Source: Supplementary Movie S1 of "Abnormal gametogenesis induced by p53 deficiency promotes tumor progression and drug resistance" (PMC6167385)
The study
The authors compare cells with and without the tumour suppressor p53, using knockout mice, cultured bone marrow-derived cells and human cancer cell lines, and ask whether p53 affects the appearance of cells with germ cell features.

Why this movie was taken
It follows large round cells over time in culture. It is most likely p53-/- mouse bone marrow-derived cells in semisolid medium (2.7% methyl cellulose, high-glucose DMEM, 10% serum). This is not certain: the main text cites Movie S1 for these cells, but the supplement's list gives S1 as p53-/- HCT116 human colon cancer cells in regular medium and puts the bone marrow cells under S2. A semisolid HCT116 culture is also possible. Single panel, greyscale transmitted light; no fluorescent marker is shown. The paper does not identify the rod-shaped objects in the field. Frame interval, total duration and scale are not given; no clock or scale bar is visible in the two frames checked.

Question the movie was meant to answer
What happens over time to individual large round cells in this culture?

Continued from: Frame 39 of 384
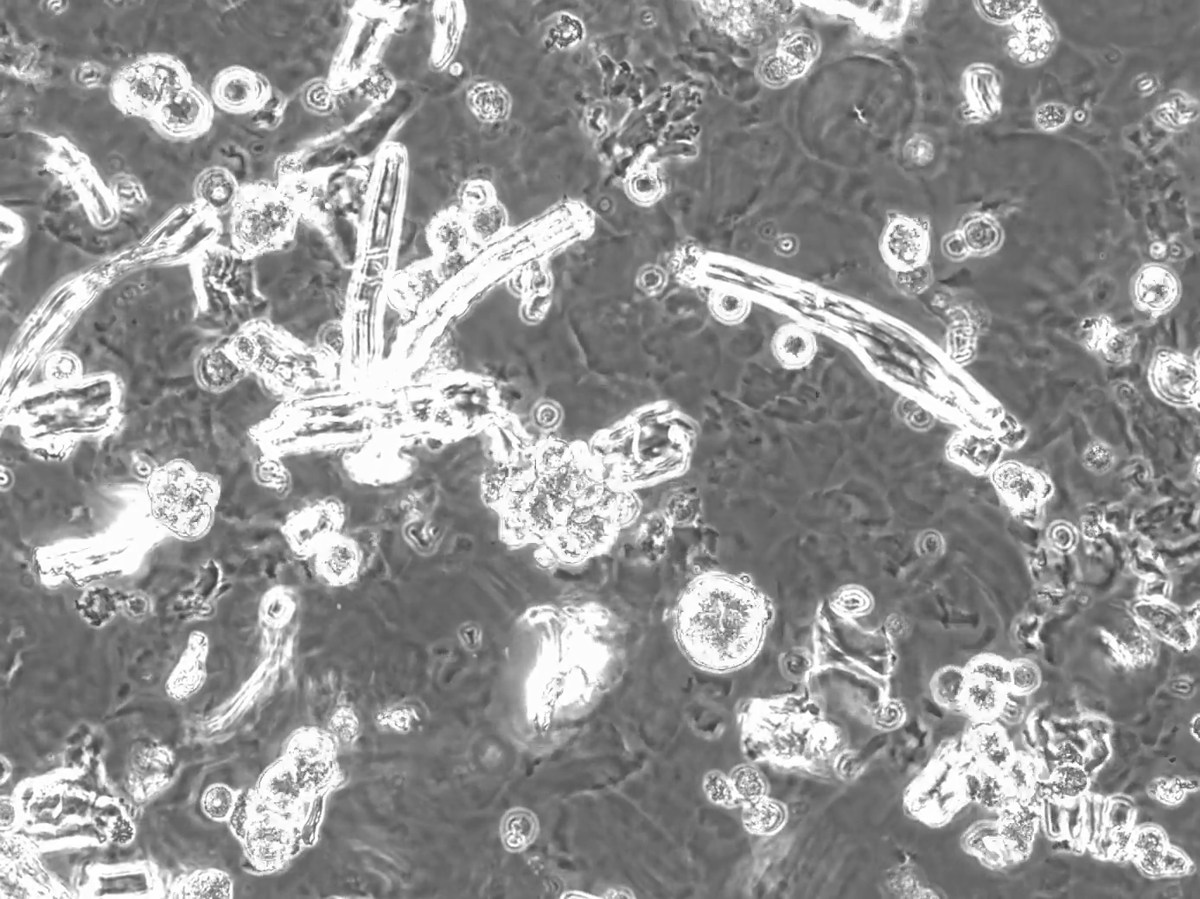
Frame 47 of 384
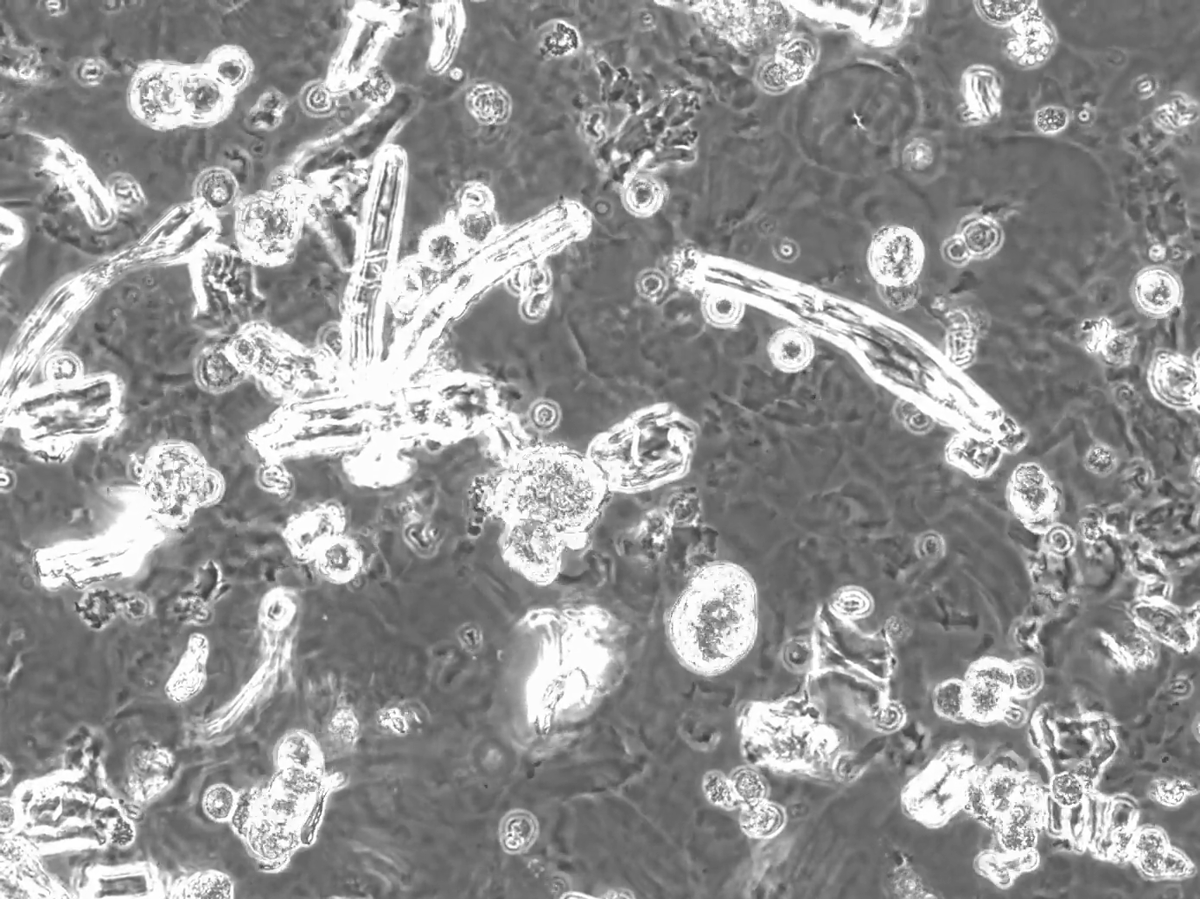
The mulberry-like mass takes most of its small lobes back, so the surface blebbing was largely reversible. Its many rounded bumps merge into one broad, finely granular body with a few larger lobes on the side toward the giant body. A rebuilt actomyosin cortex pulling in blebs would explain this, and it weakens both apoptotic breakup and a syncytium dividing into stable cells. The remaining lobes could be attached cells or larger blebs; fusion is still unproven. As the mass draws away from dark granular material at its edge, that material is probably being uncovered rather than shed. The rosette at the nearby bright rod also smooths, keeping a lobe at its side.

The giant body ends its long round phase and stretches into an oval with its granules off-centre, again without a furrow. Contacts change too: the two-lobed body turns and meets its round neighbour, a cell leaves the curved rod's end, and a lobed group separates from the aggregate below it.

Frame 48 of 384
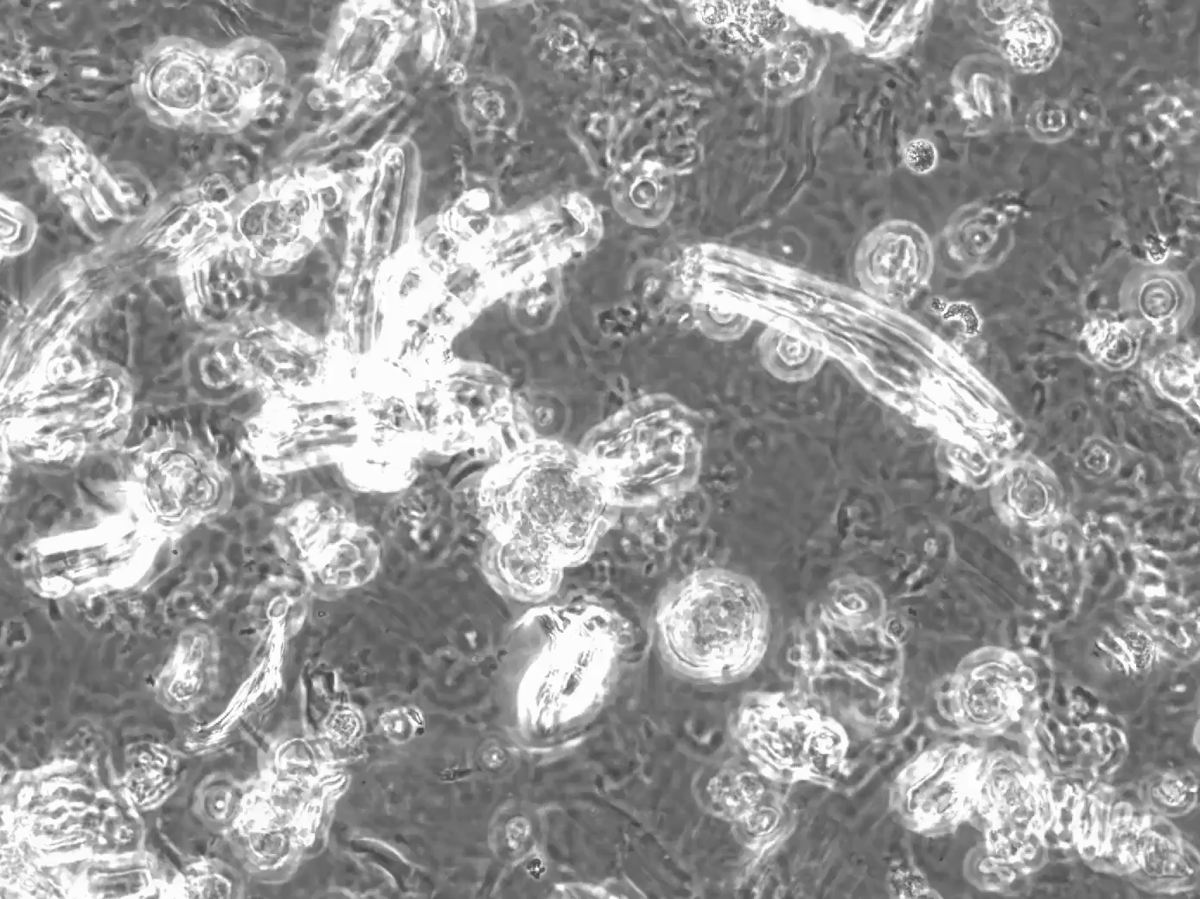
The giant body returns from an oval to a near circle, so its stretch was another reversible deformation rather than the start of division. The focal plane shifts between these frames and widens every halo, but that alone would enlarge the oval in all directions. Instead, the body becomes wider without becoming longer, with its granules more central, as expected if cortical tension evened out again. No furrow or released cell is visible.

The mass beside the rod cluster keeps its main granular body and attached lobe, so the lobe outlasts the small blebs and may be an adherent cell. The dark material at its edge is no longer distinct, perhaps only because of focus.

Small granular bodies near the curved rod become sharp as others blur, so cells or remnants lie at several heights. Overlap could therefore mimic fusion or shedding, and cell borders lost in this interval, including those of the upper two-lobed group, are not evidence of fusion.

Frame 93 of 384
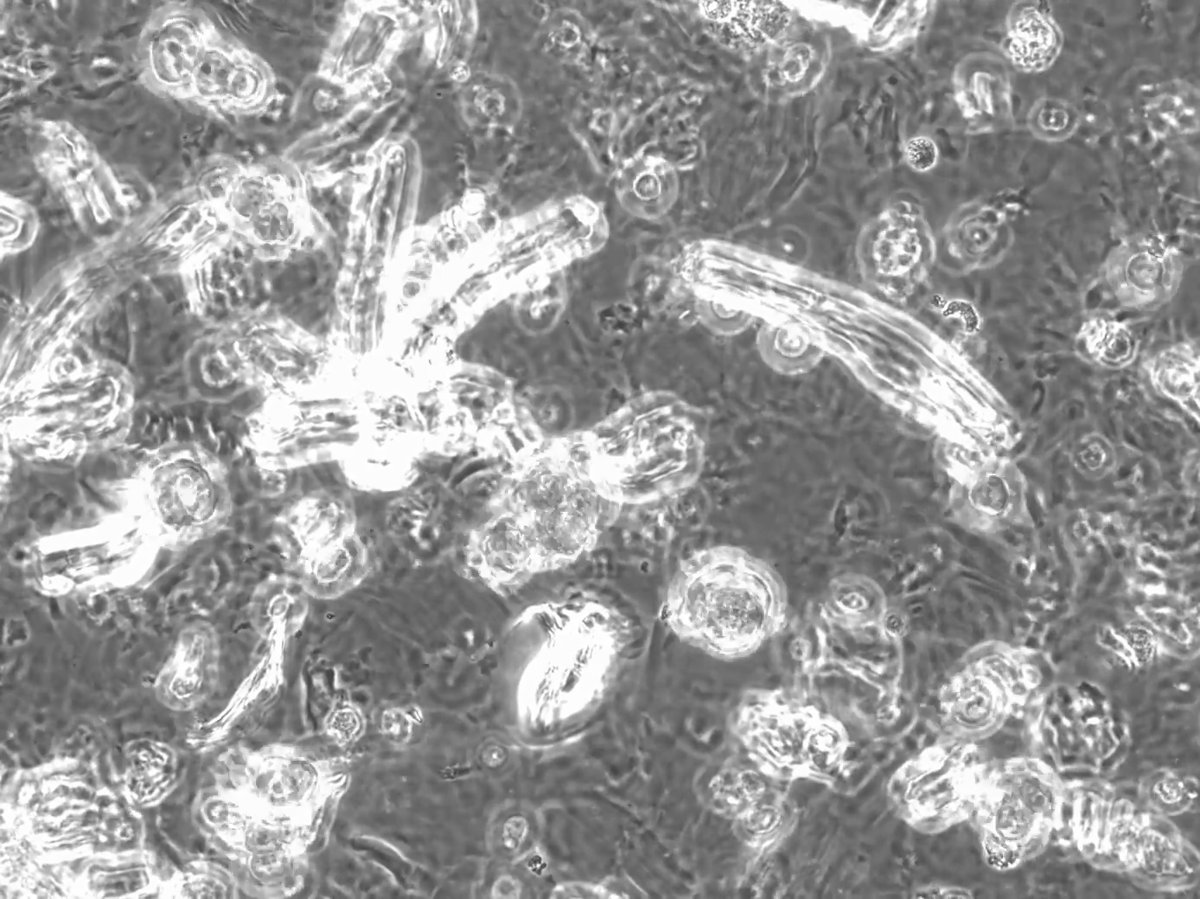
The giant body briefly throws out a beaded arm, the first strong sign that it may hold more than one unit. A round, bordered bulge appears at frame 67; at 68-69 a string of small knobs carries a rounded unit at its tip far beyond the body, and by 70 all of it has been drawn back into an egg shape. Cells loosening inside a cluster and being pulled in again would explain this, although one cell pushing out linked blebs could look similar. A clear, rounded cap then swells beside the granular part, with a waist between them at frame 77, and is taken back. The body ends rounded with small bumps. Neither the arm nor the waist led to separation.

The mass beside the rod cluster is losing its compact, rounded form and probably spreading. Lobes first rearrange around its edge, then the body widens, draws out away from the rods and loses much of its bright halo, leaving a ragged, finely granular patch. Thinning as adhesion overcomes cortical tension would explain this; a failing membrane in a dying cell could look similar, but no burst is visible. The lobe I called long-lasting is now harder to tell from the main mass, so its identity as a separate cell is less secure.

The cell at the curved rod's end moves away and returns, so that contact is reversible too. The granular cell above the rod becomes knobbly, consistent with blebbing. The lower-left chain gathers into a compact clump, without showing fusion.

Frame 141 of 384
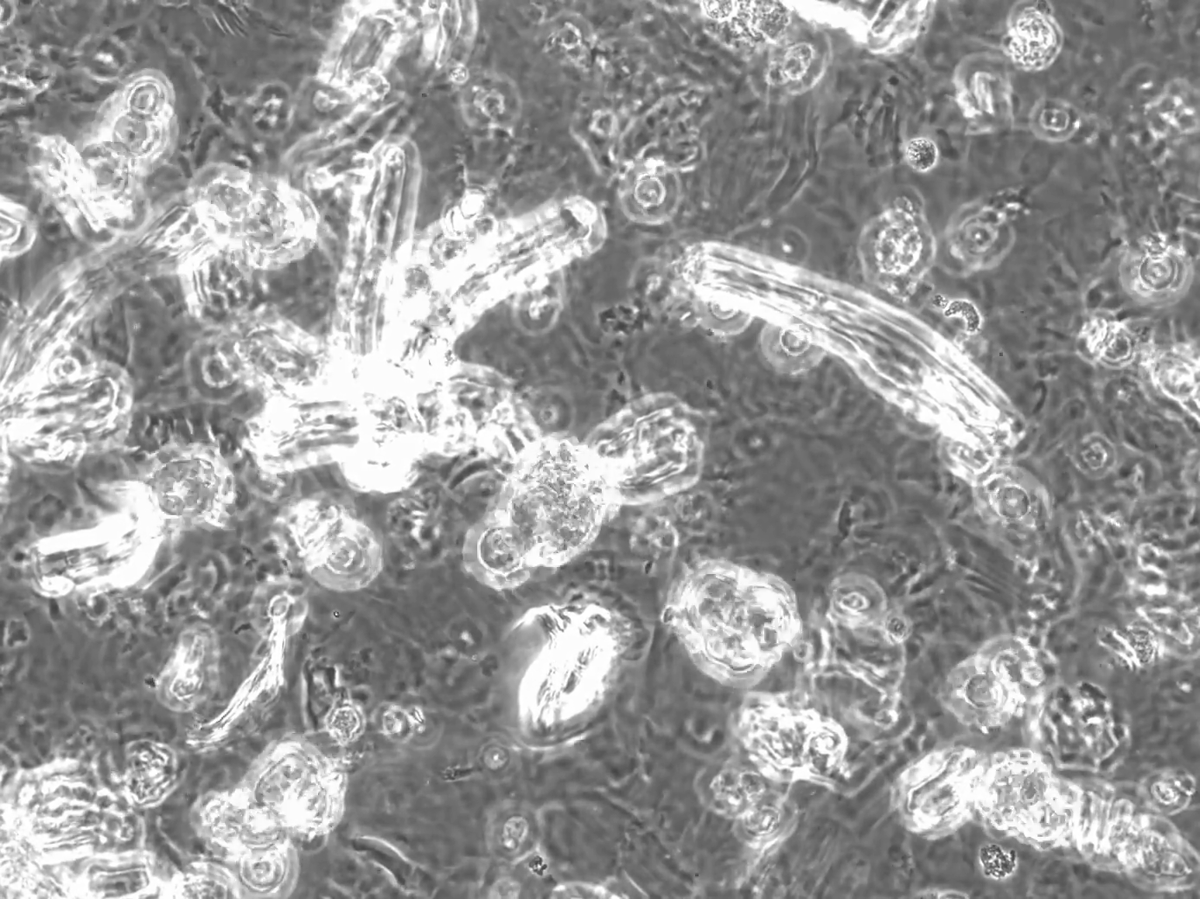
The mass beside the rod cluster has pulled itself back together, so its earlier thinning was neither stable spreading nor membrane failure, as I had suggested. It passes through several lobed shapes and rounds into a finely granular oval, probably as cortical contraction again outweighs adhesion. A round, well-outlined body now sits against it. It can be followed from within the mass at frame 99 to its edge at 121, so it is more likely a cell than a fresh lobe.

The giant body becomes broader and more angular, and several rounded outlines appear inside it. A tight cluster, overlying blebs, vacuoles or engulfed cells could produce these; after its beaded arm, a cluster is the more likely of these. It has not separated into parts.

The knobbly cell above the curved rod falls still. Its shape changes fade to about the level of empty background by frame 120, yet its knobs stay out instead of being drawn back. That fits a cell that is dying or has lost contractility better than continued blebbing, though no viability marker is present.

The upper-left aggregate compacts, then elongates and reaches a short rod that has barely moved, which suggests group crawling or local flow. In the lower-right group, a cell withdraws from a small granular body that stays nearly in place: this exposes it, rather than showing it being shed.

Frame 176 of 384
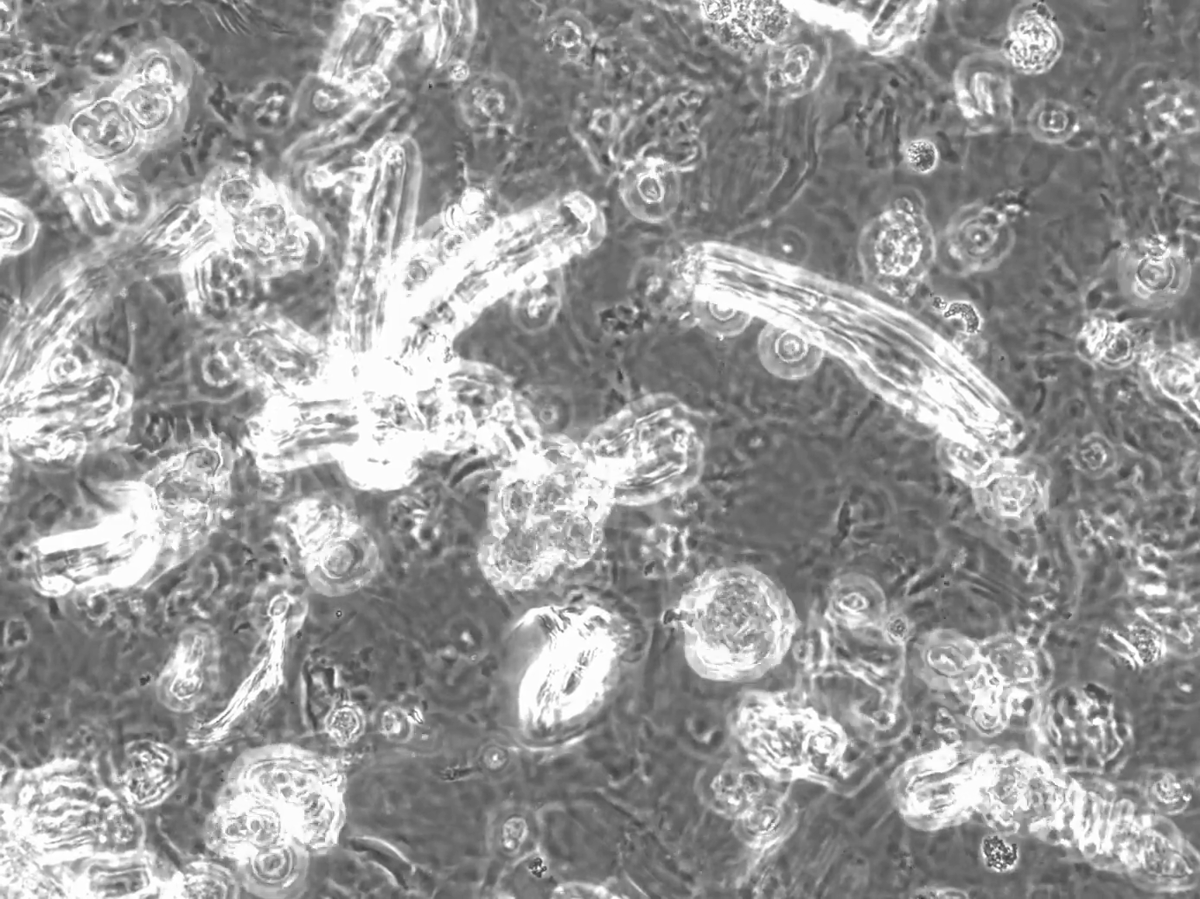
The giant body goes through another full cycle of loosening and compaction, and the rounded outlines inside it become hidden again. It draws into three lobes with deep clefts, at least one of them holding a bordered, rounded unit at frame 150, passes through a blunt triangle, then closes into a nearly smooth sphere with granules centred inside a clear margin, and stays round. Units in a cluster that lose and regain tight contact would explain both states, because compaction hides borders without removing cells. Folded lobes of a single cell or syncytium remain possible. Nothing separates, so the clefts again were not completed cytokinesis.

The mass beside the rod cluster does the reverse, turning from a rounded oval into a ragged, many-lobed patch, and the well-outlined round body against it is no longer distinct after about frame 165. It is probably a cell now overlain or drawn in; a retracted lobe is also possible.

The lower-right group stretches toward the chain below, then draws back into several rounded units, probably adherent cells regaining tension; division is not shown. The lower-left clump compacts into one rounded mass, with borders still visible inside.

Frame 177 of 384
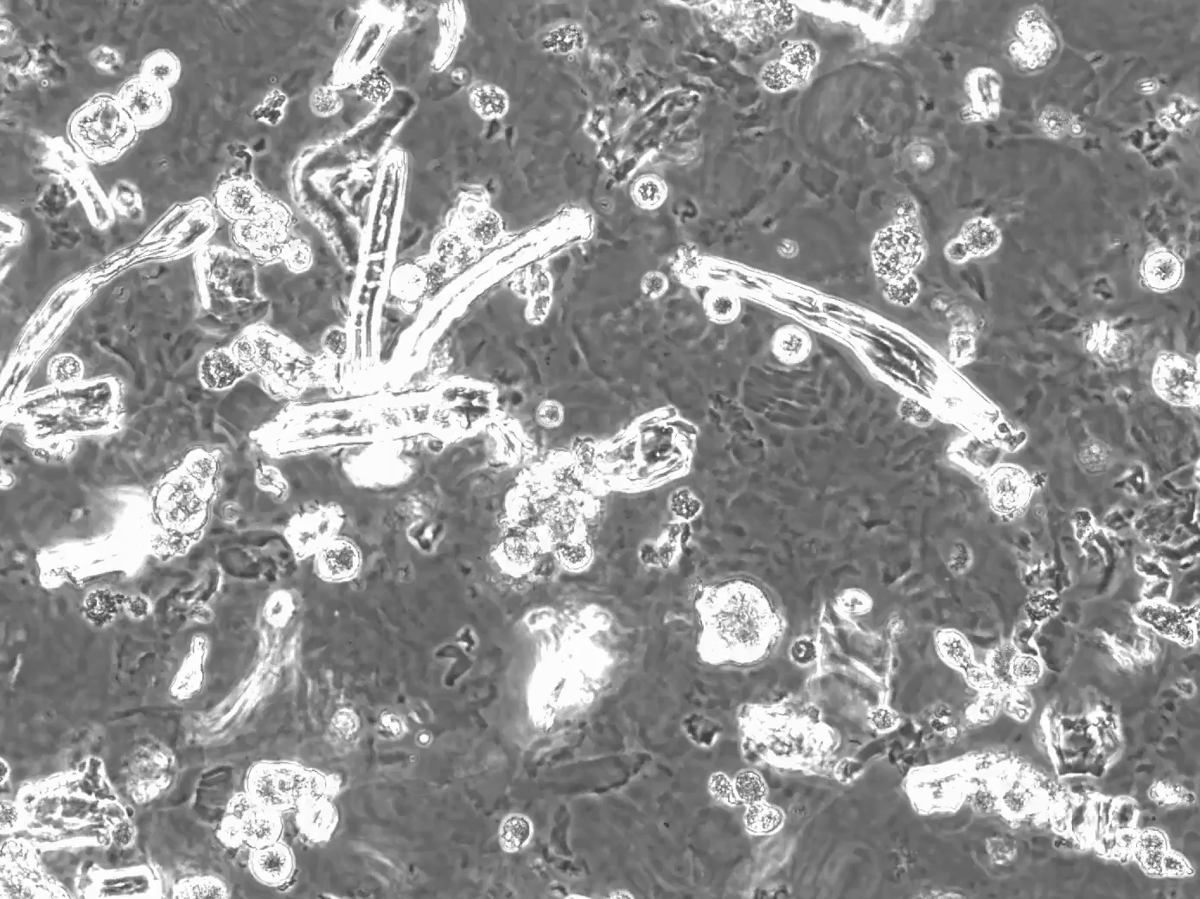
Most groups keep their arrangement in this single step, so the cells probably changed little; the focal plane moved back onto them and the field jumped slightly at the same time, so a pause in recording cannot be excluded. Borders that return and halos that shrink therefore do not show separation or shrinkage. What the sharper view does show is that several aggregates contain distinct cells. The mass beside the rod cluster resolves into rounded granular units packed around a bright centre, and the lower-left clump and the group by the upper-left rod show similar units. That makes wholesale fusion less likely there, although the units' bright centres could still hide fused cells. The ragged look I gave the mass at frame 176 was therefore at least partly defocus, as was some of the giant body's smoothness.

The giant body keeps its central granules, but its edge is gently scalloped. Tightly packed peripheral cells would explain that, as would shallow cortical blebs. It has no furrow. The small dark granular body beside it has lain there since frame 6, so it was not shed now.

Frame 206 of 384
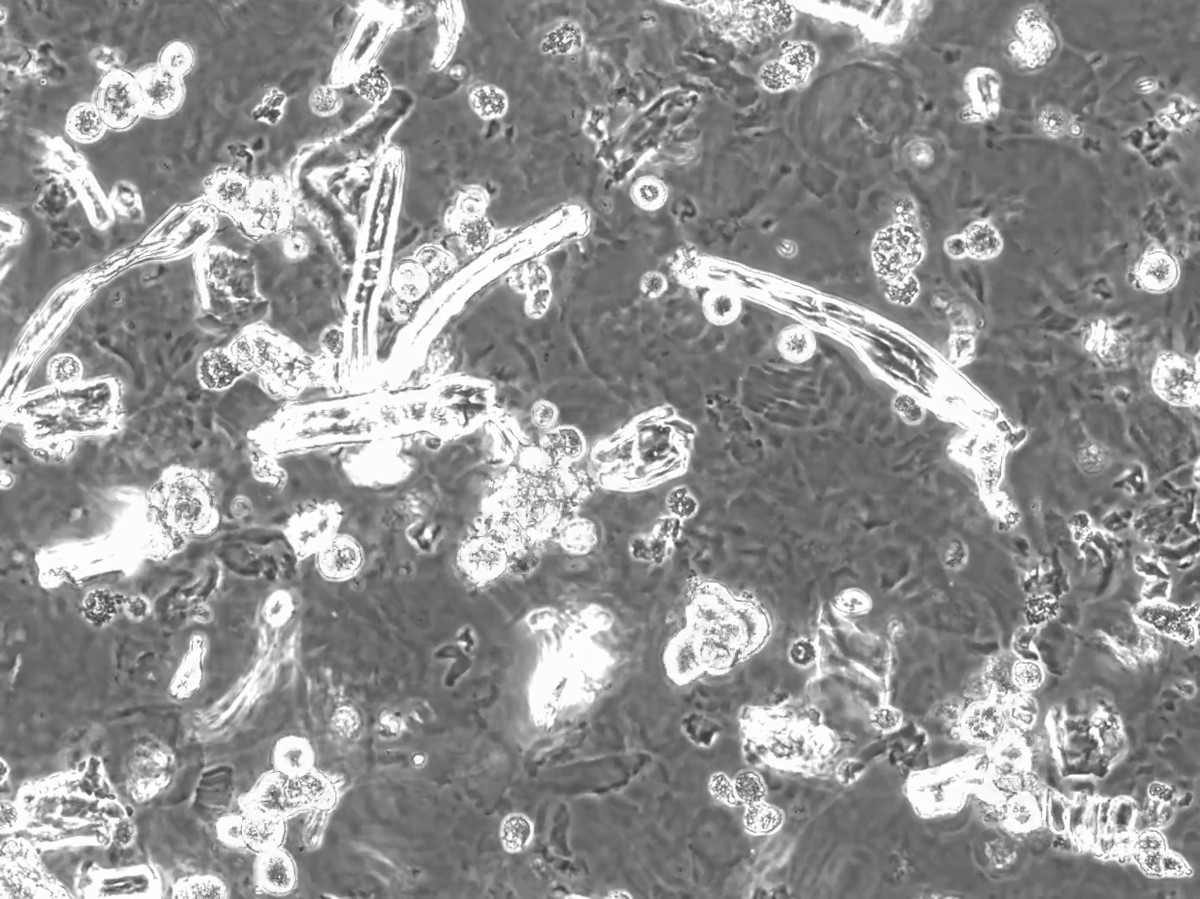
The giant body loses its rounded state again, and its reshaping looks increasingly like cells rearranging inside a tight cluster. It broadens into an oval, turns lobed and boxy, then ends with deep clefts, a finger-like lobe and several overlapping rounded outlines inside. Because similar outlines appeared around frame 141, a cluster now carries more weight than a single cell or syncytium; folded lobes or blebs could still mimic it. Nothing detaches.

In the upper-left chain, one large unit with internal borders abruptly lets out a smaller round cell between frames 187 and 188, leaving a larger body that still shows rounded structures inside. The sudden exit and unequal sizes favour a cell slipping out from under or within the larger one; a late, unequal division is possible but no cleavage is visible. The small cell stays in contact and comes into line with the chain.

The mass beside the rod cluster pulls away from the bright rod while keeping round cells at its edge, and the lower-right group draws down onto the chain below, consistent with collective crawling and adhesion. The cell at the curved rod's end alternately elongates and rounds up, then tapers into a tail, probably by gripping the rod.

